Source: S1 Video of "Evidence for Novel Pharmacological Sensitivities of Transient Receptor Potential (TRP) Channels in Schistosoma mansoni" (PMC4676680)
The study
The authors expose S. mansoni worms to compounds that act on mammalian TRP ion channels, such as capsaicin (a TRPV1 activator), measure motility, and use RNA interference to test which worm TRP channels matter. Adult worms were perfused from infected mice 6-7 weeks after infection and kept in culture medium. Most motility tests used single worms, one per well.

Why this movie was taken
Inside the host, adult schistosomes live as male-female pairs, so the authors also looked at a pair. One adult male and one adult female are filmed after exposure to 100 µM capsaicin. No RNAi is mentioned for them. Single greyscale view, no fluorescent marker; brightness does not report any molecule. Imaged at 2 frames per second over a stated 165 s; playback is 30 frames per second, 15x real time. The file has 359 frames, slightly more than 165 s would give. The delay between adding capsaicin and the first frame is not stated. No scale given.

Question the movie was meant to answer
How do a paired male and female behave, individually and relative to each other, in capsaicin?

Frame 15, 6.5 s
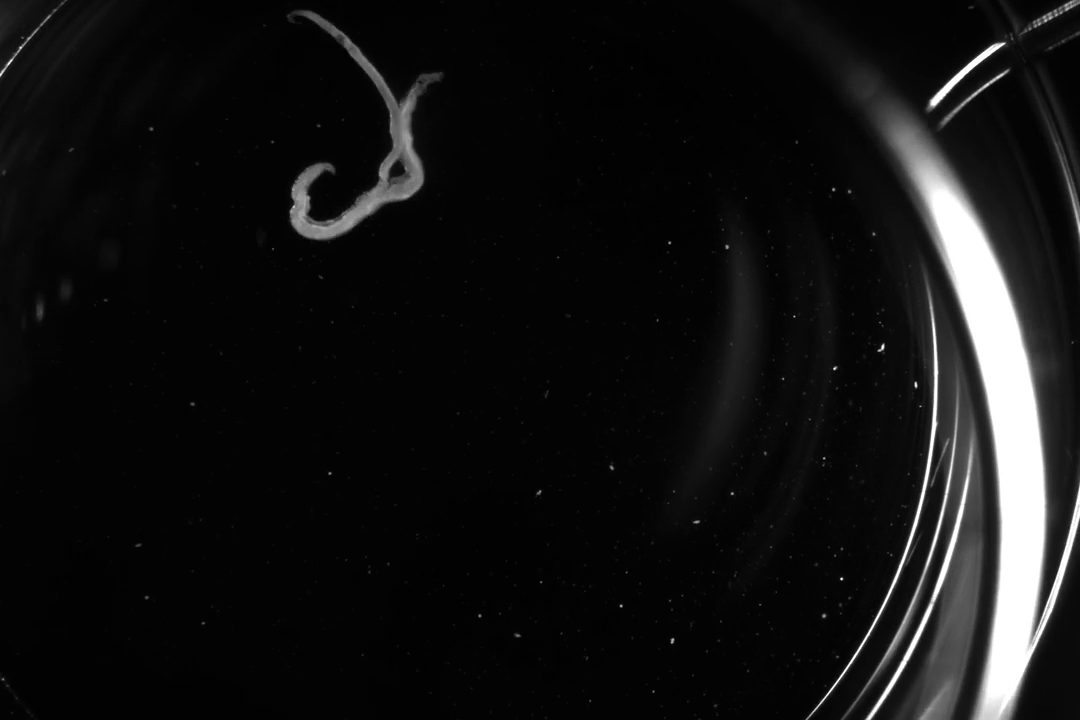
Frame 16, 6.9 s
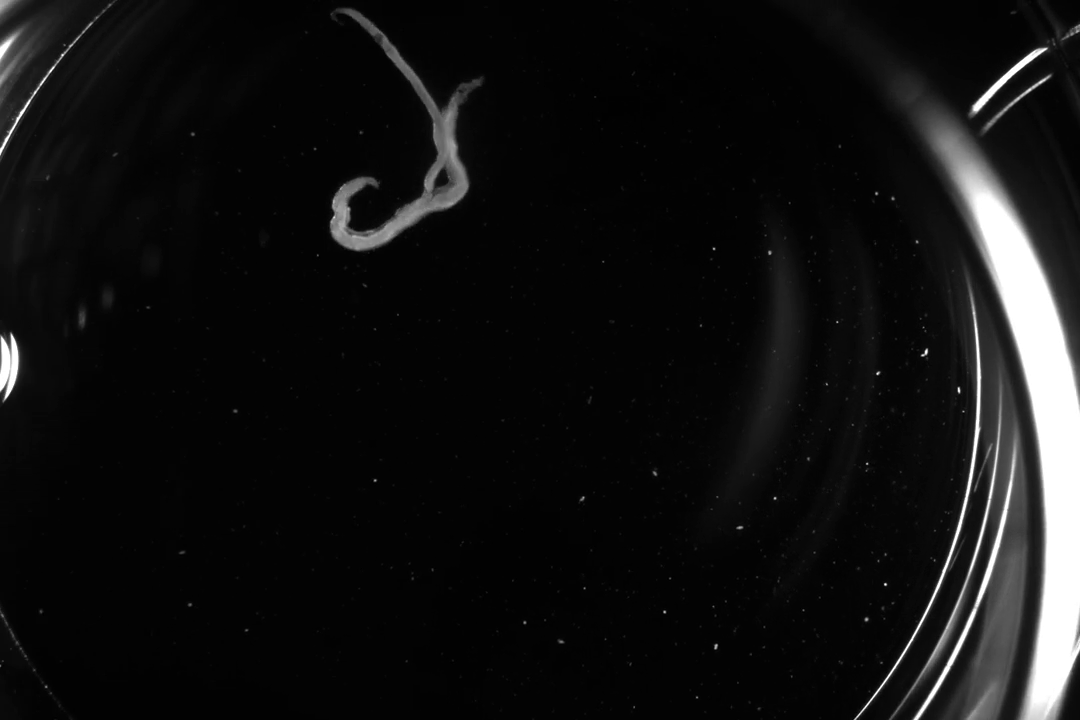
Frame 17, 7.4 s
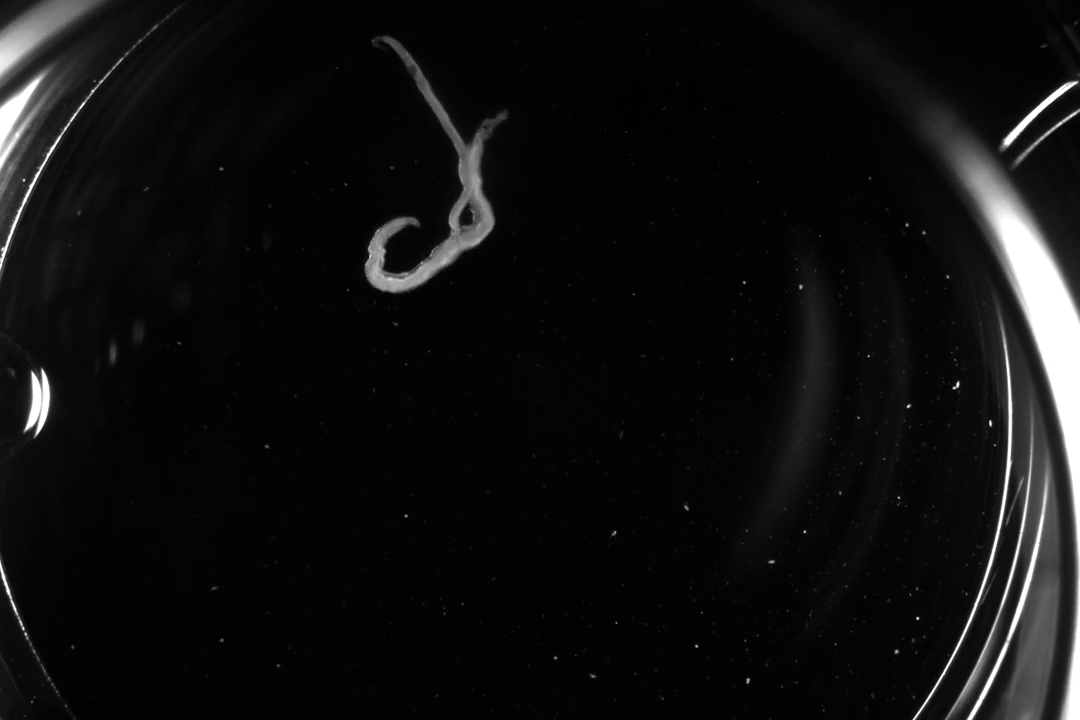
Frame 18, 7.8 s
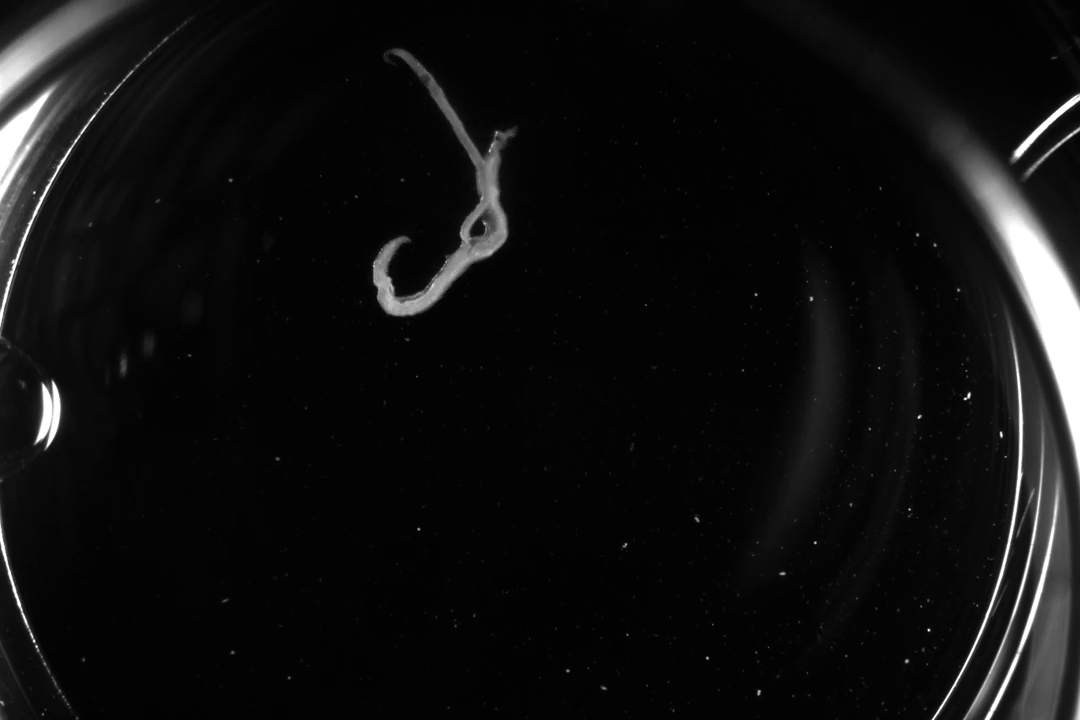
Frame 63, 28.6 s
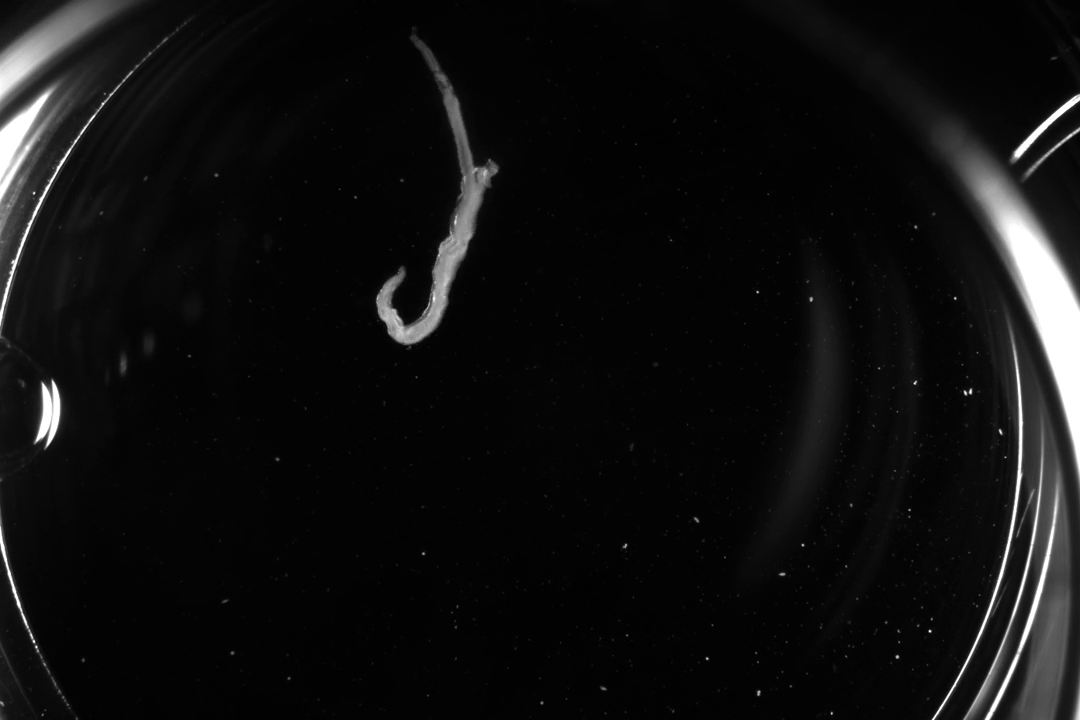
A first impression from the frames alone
The female almost always leaves on the concave side of the male's tail hook, while his head bends to the other side; this arrangement turns over as a unit when the pair rolls. Seen: at 6.5, 18.4, 37.3, 42.4, 49.3, 70.1, 117.5 and 153.0 s the hook opens toward the side where the female's strand leaves, and the male's short head points the other way. Hook, head and strand swap sides together at 46.1-49.3 s (note 10), and hook and head do so at 142.0 s (note 15). Established: the gynecophoral canal is ventral. Inference: the hook is a sustained ventral curl of the rear, while the head, and at times the arched front, flex dorsally. That gives one explanation for two things the notes treat separately: dorsal flexion would tend to open the front of the canal, and ventral curl would help keep the rear of the female in. Whether this front-back opposition is normal for pairs or appears in capsaicin is unknown.

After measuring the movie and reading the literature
Male fluke's tail curls toward his mate
In the single pair of blood flukes filmed in capsaicin, the male's tail stays curled to the side where the female leaves his groove while his head usually bends the other way, much as ordinary fluke anatomy would lead one to expect.

What the film cannot answer comes first: it shows one pair, in capsaicin, from one side, without a vehicle control. Nothing here says whether the posture is normal or drug-induced.

A male schistosome holds the female in a groove along his belly. Here she hangs partly out of its front end. The first reader saw that she leaves on the side toward which his tail hooks, while his head points the other way. That is so in 195 of 207 scorable frames; 138 further frames could not be scored. Because postures last long, time-shifted data reach 91%, so frame counts alone prove little. The stronger evidence is rolling: in all seven reversals that I resolved by eye, hook and head changed sides together. Of seven mismatches at frames 128-140, six show the female emerging at the hook-side margin and draping across him. The rule has true exceptions for the head, at 223 and around 291-293. A stricter measure, with both female and head on the expected sides of the trunk axis, holds in 75%.

Is this dorsal against ventral? I looked for the ventral sucker in every ninth scorable frame. A cup at the head base lies on the female-facing or outer side of the bend in 15 of 23 frames, is unclear in 6 and looks opposite in 2. I read this unblinded. It favours a dorsally bent head. That the hook is ventral is inferred from its opening toward the canal side.

The proposed function fares less well. If the curl held the female in, a tighter hook should go with less of her showing. Visible female area does not follow hook size (rho 0.05), and in the last 41 frames the trend runs the wrong way (0.63). Area does rise with dorsal arching of the front (0.52; 0.33 after detrending, matched by 3% of time shifts), which fits a canal opening in front but is only a correlation in one animal. The arch itself is not constant, opposing the hook in a third of frames before 102 and nearly all after 142.

The source paper says only that pairs separate; its Figs 1 and 4 plot motility with the sexes apart. The ventral canal is established, and partly protruding females are described. What remains new is the description of how tail, head and exit relate in this pair. I take it as a real, mostly expected posture, with function untested.

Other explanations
1. Slow autocorrelation or coincidence: a shifted series reaches 91%, so frames alone are weak; 7/7 joint reversals argue against it. About 5%.
2. Hook or head bend is lateral, not dorsoventral: sucker side agrees in 15/23, unclear 6, opposite 2; canal edges not seen. About 10%.
3. The female pushes the head aside passively: head stays bent at 118-140 when she leaves further back, which argues against pushing alone. About 20% as the main cause of head angle.
4. Capsaicin causes or exaggerates the posture, as against ordinary posture: no control; about 25% that it contributes substantially.
5. Front bend and exposure correlate because of time trend or viewing angle, not canal opening: not excluded; detrending lowers rho from 0.52 to 0.33.
6. Tracing or flipped images: reversals are plain by eye and surroundings do not flip. Under 2%.

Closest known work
Nearest: PMC6078403 (opened, passages): the gynecophoral canal is a ventral groove holding the female, with richly innervated flaps. Same anatomy; what is left as new is only the frame-by-frame relation of tail curl, head bend and female exit in one pair.
PMC3542114 (opened, passages): uncoupling pairs, and a female that had protruded considerably from the canal; no posture relation in the passages read.
PMC4055629 (opened, passages): pair separation, sucker detachment and persistent coiling under kinase inhibitors, sustained coiling seldom seen in controls; no dorsal/ventral assignment in passages read. If the hook counted as coiling, that would lean toward a drug effect.
PMC5963811 (opened, passages): repeats that capsaicin separates pairs.
Nine searches returned no open paper that by title or opening describes opposed front-back bending in pairs; older pairing literature may be outside this set.

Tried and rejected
Frames 128-140 as real counterexamples: rejected for 6 of 7. Frames as independent samples: rejected for autocorrelation. Frames 135 and 148 as tracing faults: rejected on viewing, they are real rolls. Constant S-shape: rejected for frames 15-101. Hook size limiting female exposure: not supported (rho 0.05). Head always opposite the hook: rejected at 223 and about 291-293. Test in S2/S3: impossible.

